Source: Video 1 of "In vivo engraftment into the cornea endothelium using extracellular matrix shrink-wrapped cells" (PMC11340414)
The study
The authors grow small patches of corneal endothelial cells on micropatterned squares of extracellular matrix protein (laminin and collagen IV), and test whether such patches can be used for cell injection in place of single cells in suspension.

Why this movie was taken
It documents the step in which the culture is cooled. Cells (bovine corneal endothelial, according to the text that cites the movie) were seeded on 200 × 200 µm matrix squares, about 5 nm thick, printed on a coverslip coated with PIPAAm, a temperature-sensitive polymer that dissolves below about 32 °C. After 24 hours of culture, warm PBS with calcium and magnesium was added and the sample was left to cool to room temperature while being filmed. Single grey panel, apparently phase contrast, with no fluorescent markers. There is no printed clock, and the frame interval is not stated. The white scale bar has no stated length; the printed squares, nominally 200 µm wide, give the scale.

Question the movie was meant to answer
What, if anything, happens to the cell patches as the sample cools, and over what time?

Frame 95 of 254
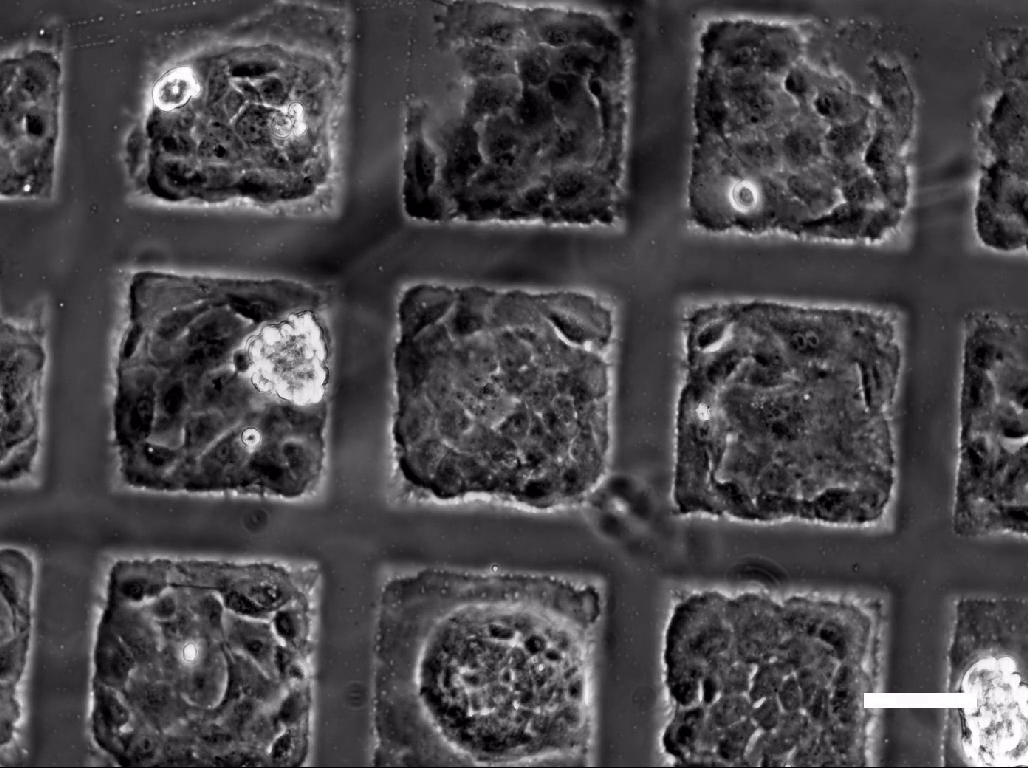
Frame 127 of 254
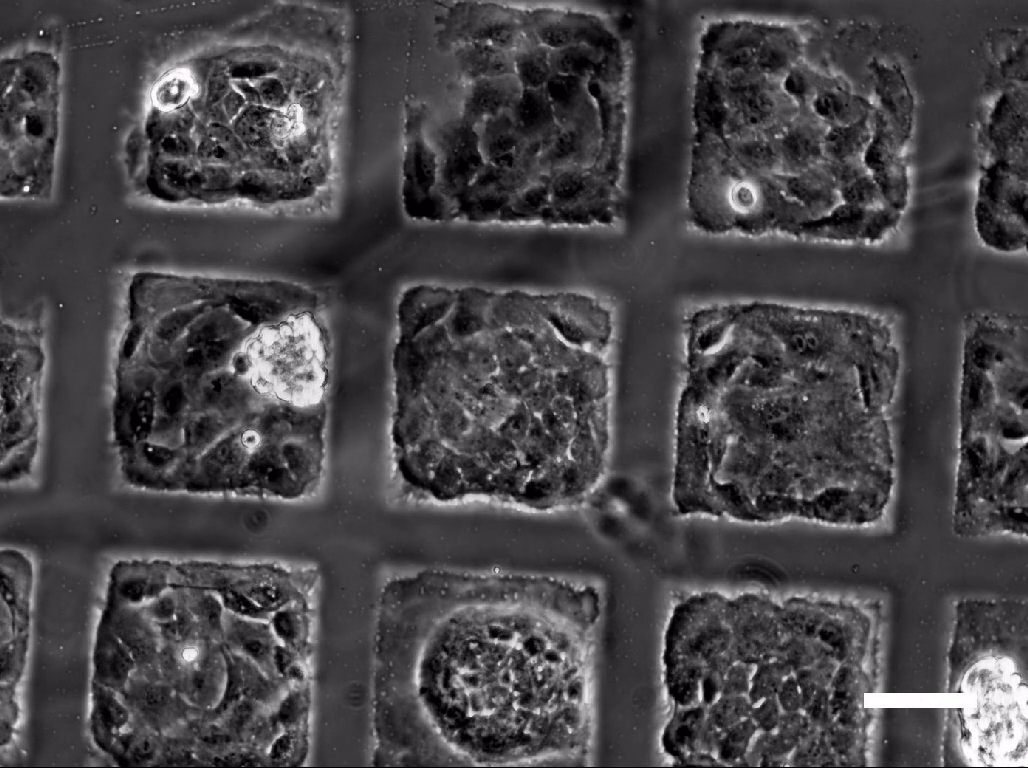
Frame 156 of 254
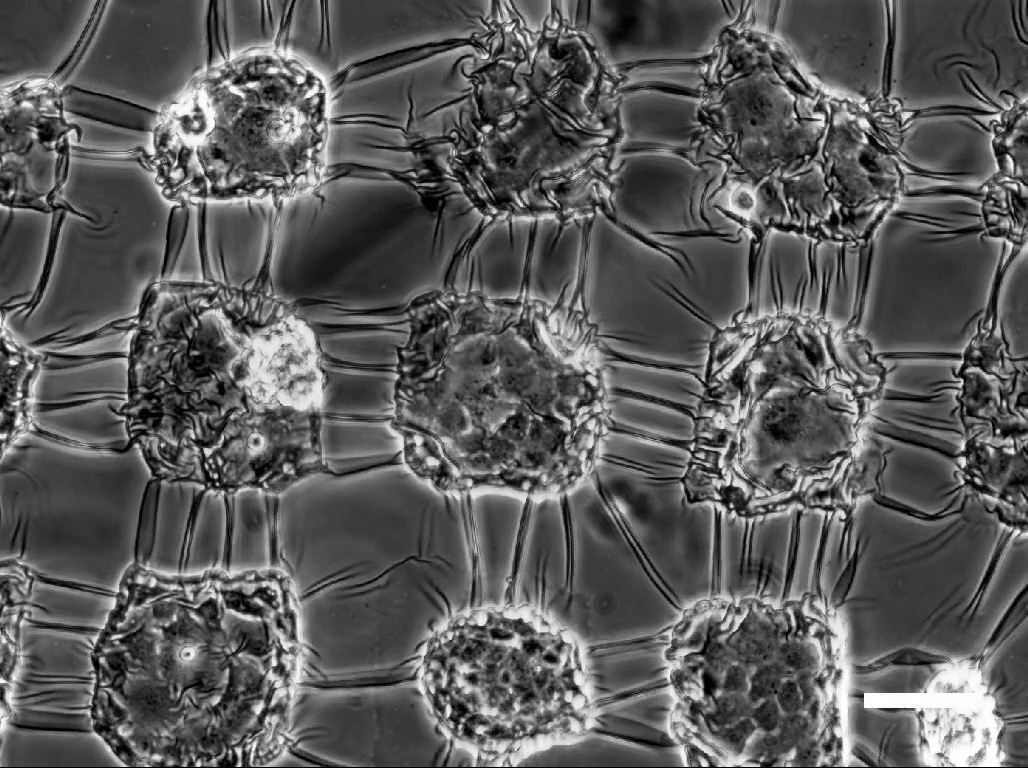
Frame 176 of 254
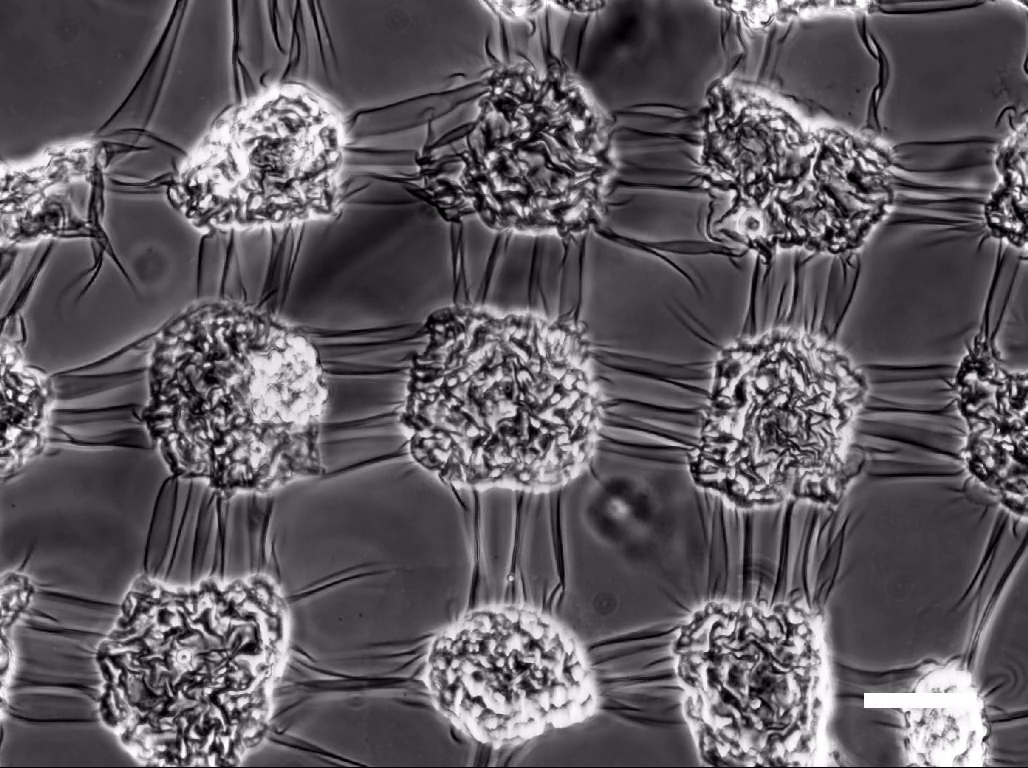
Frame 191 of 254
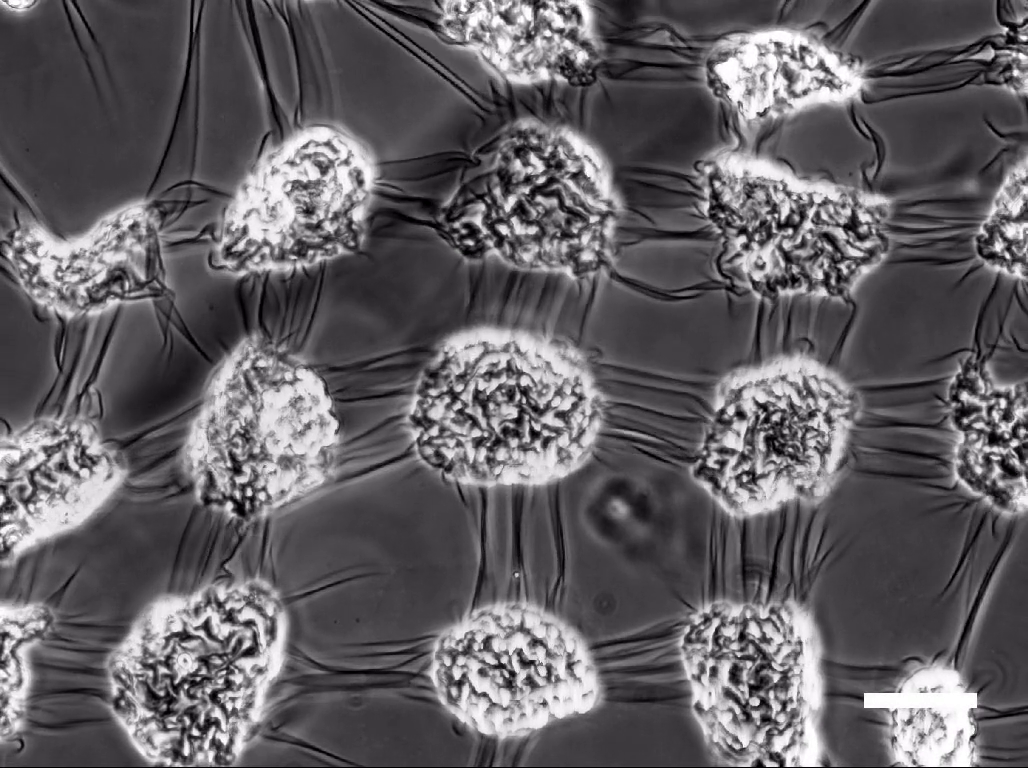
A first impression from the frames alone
Wrinkle direction maps a stress field: patch-to-patch lines in the lanes, a maze at the crossings, then coarsening into a few folds. Seen: the lanes are smooth at frame 138. By 145 they carry many fine wrinkles running from patch to patch, while the crossings, for example between the central patch and the mound, carry short worm-like wrinkles with no common direction. By 152 these have become a few long, often double-lined folds. Established: thin films wrinkle across the direction of compression, and maze patterns indicate roughly equal compression in all directions. Inference: a continuous swelling film or skin is compressed everywhere, and the patch edges relieve or reverse that compression along one axis. The cell islands therefore pattern mechanics in cell-free areas at the moment of release. The background describes only a polymer that dissolves, not one that forms a coherent, force-bearing sheet.

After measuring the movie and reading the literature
Blisters become folds that join cell patches
In the one release movie, a thin layer between cooling cell patches rose into hundreds of tiny blisters within a few frames, which stretched and merged into folds that bridged patch to patch in all ten lanes measured; what the layer is made of and what directs the folds were not tested.

The limits first. This is one field in one movie; the paper's other two movies start after release. The film is unlabelled, stress was not measured, and no wholly cell-free square is in view. The cause of the pattern is therefore inferred.

What is seen is clear. When the culture cools, the space between patches is not empty. At frames 140-142 hundreds of separate round rings, 7-9 um wide, rise across the lanes. They resemble delamination blisters. Far from cells they are nearly round; 12-20 px from cells they are already elongated. Over the next few frames they join into lines. By frame 145 the lines run from patch to patch in 10 of 10 lanes, strongly in 9 of 10, and this survives three detection thresholds. About one frame per second is implied by matching Fig. 2d by eye.

Two parts of the first reader's account need narrowing. The 'maze' at the crossings is neighbouring blisters merging. And crossings are not all without direction: none of 8 beats chance at frames 144-145, but each has only 1-6 features, two look diagonal, and four of 8 are coherent by 152. Coarsening is clear in the crossings and uneven in the lanes, with a strong fall in line number in 1 of 4.

Swelling is the better explanation of the onset. All six measured patches have edges displaced outward, not inward, at frame 143, with no change in magnification. The shift is about one pixel, quiet frames also give some outward values, and film movement itself was not resolved. Later, patch contraction probably tightens the folds into tethers.

Do cells, rather than printed edges, set direction? I cannot say. Blisters beside bare print edges align less than those beside cell-covered edges, but they are also farther from cells. At matched distance only 8 and 5 bare-edge blisters remain, and one of four bare edges aligns well.

The paper says only that PIPAAm dissolves; its scheme shows no film. Fig. 2d shows the late lines without comment and skips the blisters. Related work on printed strips says PIPAAm swells and dissolves, and blisters, radial wrinkles and labyrinths are standard in delaminating films. I rate this a new case of a known kind, mainly of practical interest: neighbouring patches look mechanically joined during release. Labelled PIPAAm and cell-free squares would decide what the layer is and whether cells are needed.

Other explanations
1. Cells pull from the start. For: lines radiate from patches, which later contract. Against: no inward edge motion at onset in 6 of 6 patches, and round blisters far from cells. 15% for onset; likely for later tightening.
2. The layer is a protein skin adsorbed over 24 h, with PIPAAm dissolving beneath it. For: lines are still visible near frame 232, about 90 frames after onset. Nothing here tests composition. 30%, alone or on top of PIPAAm.
3. Printed edges, not cells, set direction. Test run, inconclusive. Unmatched, alignment is 0.56/0.72 at cell-covered edges and 0.08/0.19 at bare edges (f143/144; n=103/35 and 77/24 blisters), but bare-edge blisters lie at median 39 px from cells against 18 px. Matched at 10-30 px from cells, only 8 (f143) and 5 (f144) bare-edge blisters remain: 0.22-0.29 against 0.50-0.65, then -0.20 (n=1) and 0.43 (n=4) against 0.59-0.88. Against a cell role: 1 of 4 bare edges (mound top) aligns at 0.53 (f143) and 0.90 (f145, n=6); the bare-cell gap shrinks by 145 (0.47 against 0.75); one of 12 cell-covered edges (BL top) is weak (0.22, 0.33); folds nucleate on bare print edge. Blisters are not independent and bare edges come from two squares. Cells needed: 50%, undecided.
4. Focus, bubble or codec artefact. Against: features grow, merge and carry on into folds that move with patches; patch centres stay registered 0.93-0.99 in 3 of 3 through f148. <3%.

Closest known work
Nearest opened: PMC5645409 (keyword passages): fibronectin strips printed on PIPAAm, which 'swells and dissolves'; strips contract on release. Same release chemistry; no cells, and no film buckling in the passages read.
PMC4355740 (keyword passages): simulated partly adherent graphene; lists circular blisters, radial wrinkles and labyrinths as known delamination forms, with direction set by stress. Same class of mechanics; no cells or PIPAAm. Its reference list includes Edmondson 2006 (buckling in quasi-2D polymers) and Vandeparre & Damman 2008 (stimulus-responsive wrinkling), not opened.
Abstracts only: PMC5263886 (blister growth and coalescence), PMC8361117 and PMC9565707 (biaxial loading and wrinkle pattern). Edge-ordered wrinkles (Bowden type) are recalled, not checked.
Left as new, after nine searches: the blister-to-fold sequence in a release coating between cell patches, described in one movie.

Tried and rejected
Bare-edge control as proof of a cell role: withdrawn after distance matching. Pooled horizontal alignment as proof of disorder at crossings: withdrawn, since it cancels diagonals and per-crossing counts are 1-6. Pre-existing specks as blister sites: rejected, 4% within 4 px against 11% by chance. Film flow toward patches: not resolved. Regular spacing (Clark-Evans 1.39): partly blister-size exclusion. Template tracking of edges after 144 and automatic texture masks failed; hand-drawn boxes used. First difference script ran out of memory, redone.

